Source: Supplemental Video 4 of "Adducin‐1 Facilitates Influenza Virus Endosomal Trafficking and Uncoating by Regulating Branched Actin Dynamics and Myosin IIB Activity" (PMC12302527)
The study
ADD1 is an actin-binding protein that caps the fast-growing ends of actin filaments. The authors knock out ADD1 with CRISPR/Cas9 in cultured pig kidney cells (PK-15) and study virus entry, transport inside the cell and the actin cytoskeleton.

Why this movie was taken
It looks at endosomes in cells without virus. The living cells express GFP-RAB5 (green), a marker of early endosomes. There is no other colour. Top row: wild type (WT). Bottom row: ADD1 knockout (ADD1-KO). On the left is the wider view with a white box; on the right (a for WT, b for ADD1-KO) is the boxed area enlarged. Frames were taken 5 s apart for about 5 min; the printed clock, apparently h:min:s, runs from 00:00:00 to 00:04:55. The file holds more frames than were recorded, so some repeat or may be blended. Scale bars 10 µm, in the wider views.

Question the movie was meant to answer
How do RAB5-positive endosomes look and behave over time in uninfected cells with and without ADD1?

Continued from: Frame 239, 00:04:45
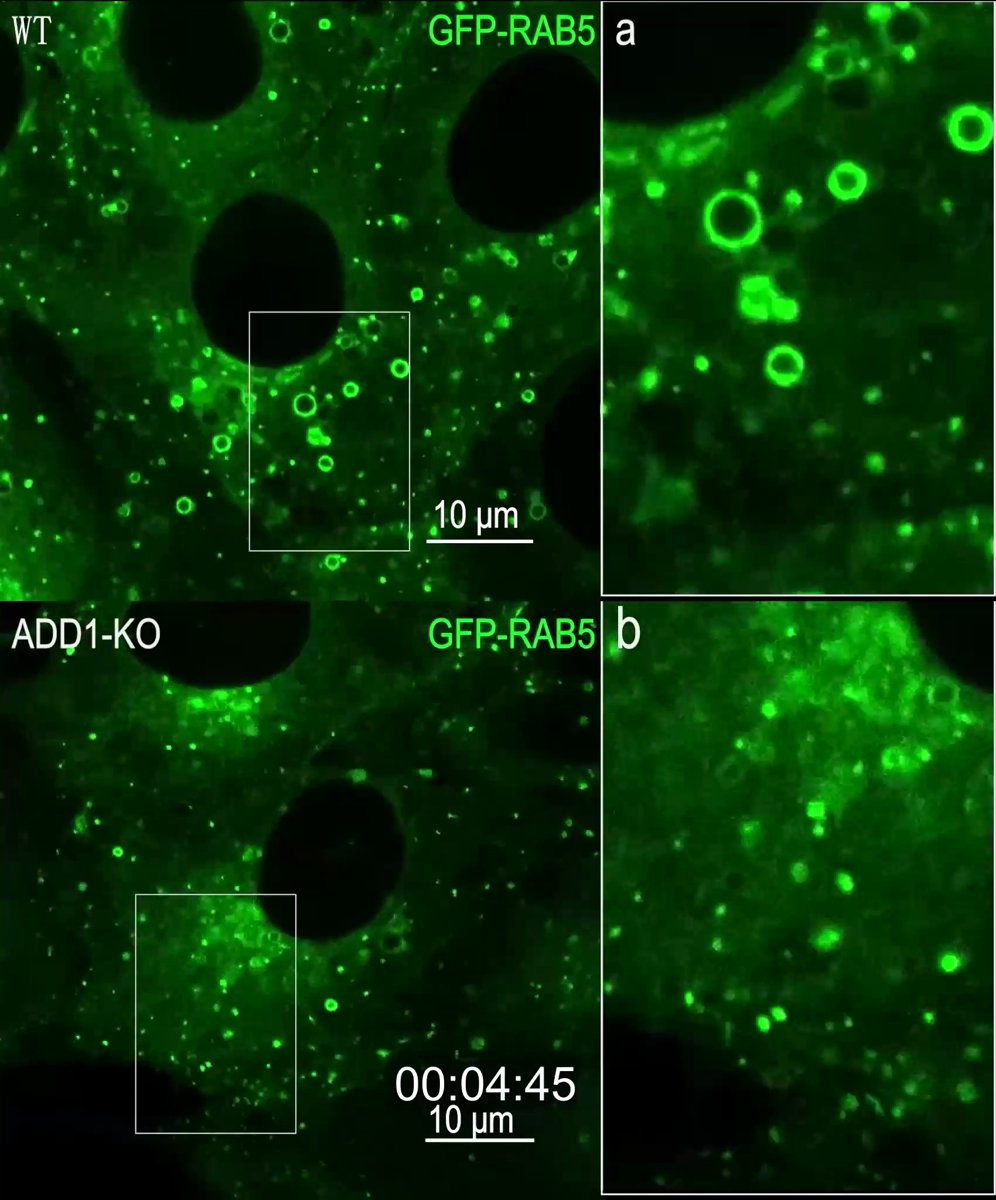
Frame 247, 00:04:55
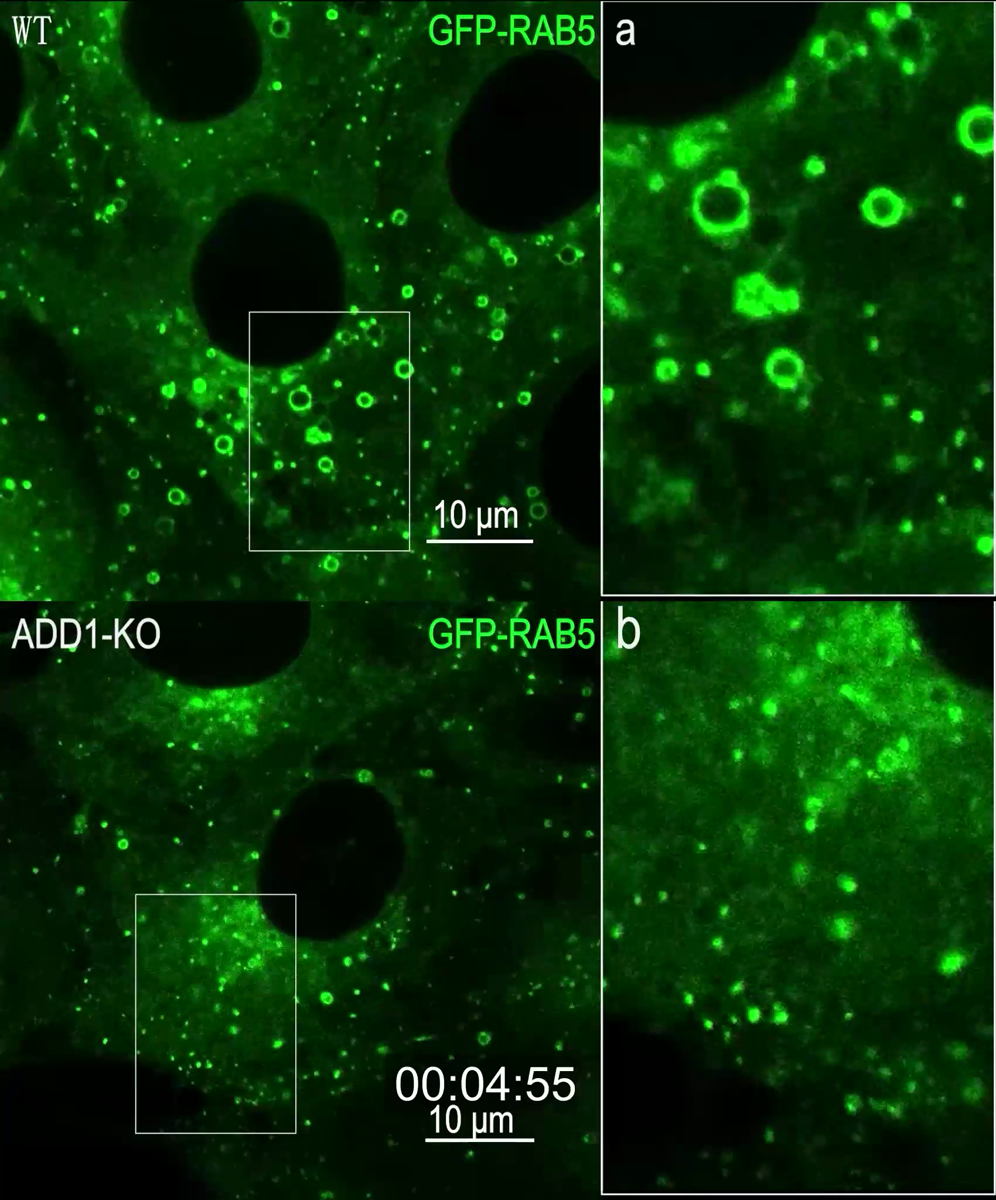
The wild-type large endosome captures a small RAB5-positive body. This body lies just off its rim at clock 285, touches it by 290 and is still a distinct bump at 295, although the endosome moves about 0.7 µm. That fits tethering before any fusion. The lumpy cluster also stays unmerged, while a smaller ring travels about 1.6 µm away in two similar steps, probably carried by a motor.

In the knockout, the thread's two spots lie about 1 µm apart within a row of separate spots, with no link re-forming. The spot beneath the former teardrop touches it again from 290, so shedding is not complete. The ring beside the nucleus loses most of its coat signal around a still-dark lumen, probably by defocus.

Overall, wild-type endosomes were larger, with wider lumens, and some behaved as if fusing, whereas knockout endosomes stayed mostly compact. Both moved and exchanged contacts without virus. ADD1 may therefore favour endosome enlargement without being required for movement, but RAB5 expression level and the few cells shown limit this inference.

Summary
RAB5 marks early endosomes, where it recruits tethering and fusion factors, so its signal shows membrane coats around unlabelled lumens. In wild type, large endosomes clustered near the nucleus and mostly exchanged contacts without merging. Three sequences looked like fusion. From clock 98 to 104 a small body vanished beside an endosome whose lumen widened from about 0.6 to 0.8 µm, and by 142 one large ring remained there. From 154 to 192 two waisted lobes beside the nucleus became one round ring. From 196 to 213 a two-lobed rod became a ring of about 1.6 µm, the size expected from two 1.1 µm endosomes pooling membrane. Overlap or focus loss is not excluded in any of them. The large endosome's coat later thinned while its lumen widened from about 1.2 to 1.5 µm.

In the knockout, endosomes stayed mostly compact, but also ran, touched and separated. One RAB5 thread held its place from about 119 until it gave way by 246, blurring at 168-172; a compact endosome reached its near end only at about 190. Timings are good only to about 5 s.

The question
The movie answers partly. Wild-type endosomes include many rings, whereas knockout ones are mostly compact or elongated (00:00:00, 00:02:22, 00:03:42, 00:04:55): the two boxed areas hold about six and one lumen-bearing endosomes per image, fewer or more with stricter or looser counting. The difference is not absolute: a knockout ring about 1 µm wide lies beside the nucleus at 00:03:42. In another uninfected pair (Supplemental Video 1) it is smaller, with rings in both genotypes. The authors describe random movement rather than movement for fusion after knockout. Here typical 5 s steps were shorter in the knockout box (median about 0.15 against 0.3 µm), but long runs occurred in both, and too few mergers were seen to compare fusion rates. A parallel exists: HeLa cells lacking another capping protein, CapZ, accumulate small RAB5 endosomes because denser actin impedes their fusion (PMC8654373). One focal plane, few cells and unmatched GFP-RAB5 levels limit the inference; rescue with ADD1 would be needed.

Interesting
1. A knockout RAB5 thread 2-3 µm long lasts about two minutes (00:02:08 to 00:03:56). Extra actin growth on uncapped filaments might stabilise it, but it existed before the compact endosome reached it, so its collapse need not be a cut. Confidence is low, without a matched wild-type tubule. Tubule lifetimes could be measured in both genotypes with actin and sorting markers, with ADD1 rescue.

2. Wild-type endosomes with thick and thin RAB5 coats sit side by side (00:00:00 to 00:03:42). The thin-coated ones may be exchanging RAB5 for RAB7, or be young macropinosomes. The contrast is clear, its cause uncertain. RAB7 imaging and a dextran pulse would separate these.

3. RAB5 forms a dense cloud beside two knockout nuclei, where wild type has a more streaked band. Supplemental Video 1 shows such a cloud beside an uninfected wild-type nucleus too, so it is probably a common gathering of small endosomes near the microtubule-organising centre, not an effect of ADD1 loss. Centrosome labelling and z-stacks across many cells could test whether its density differs.

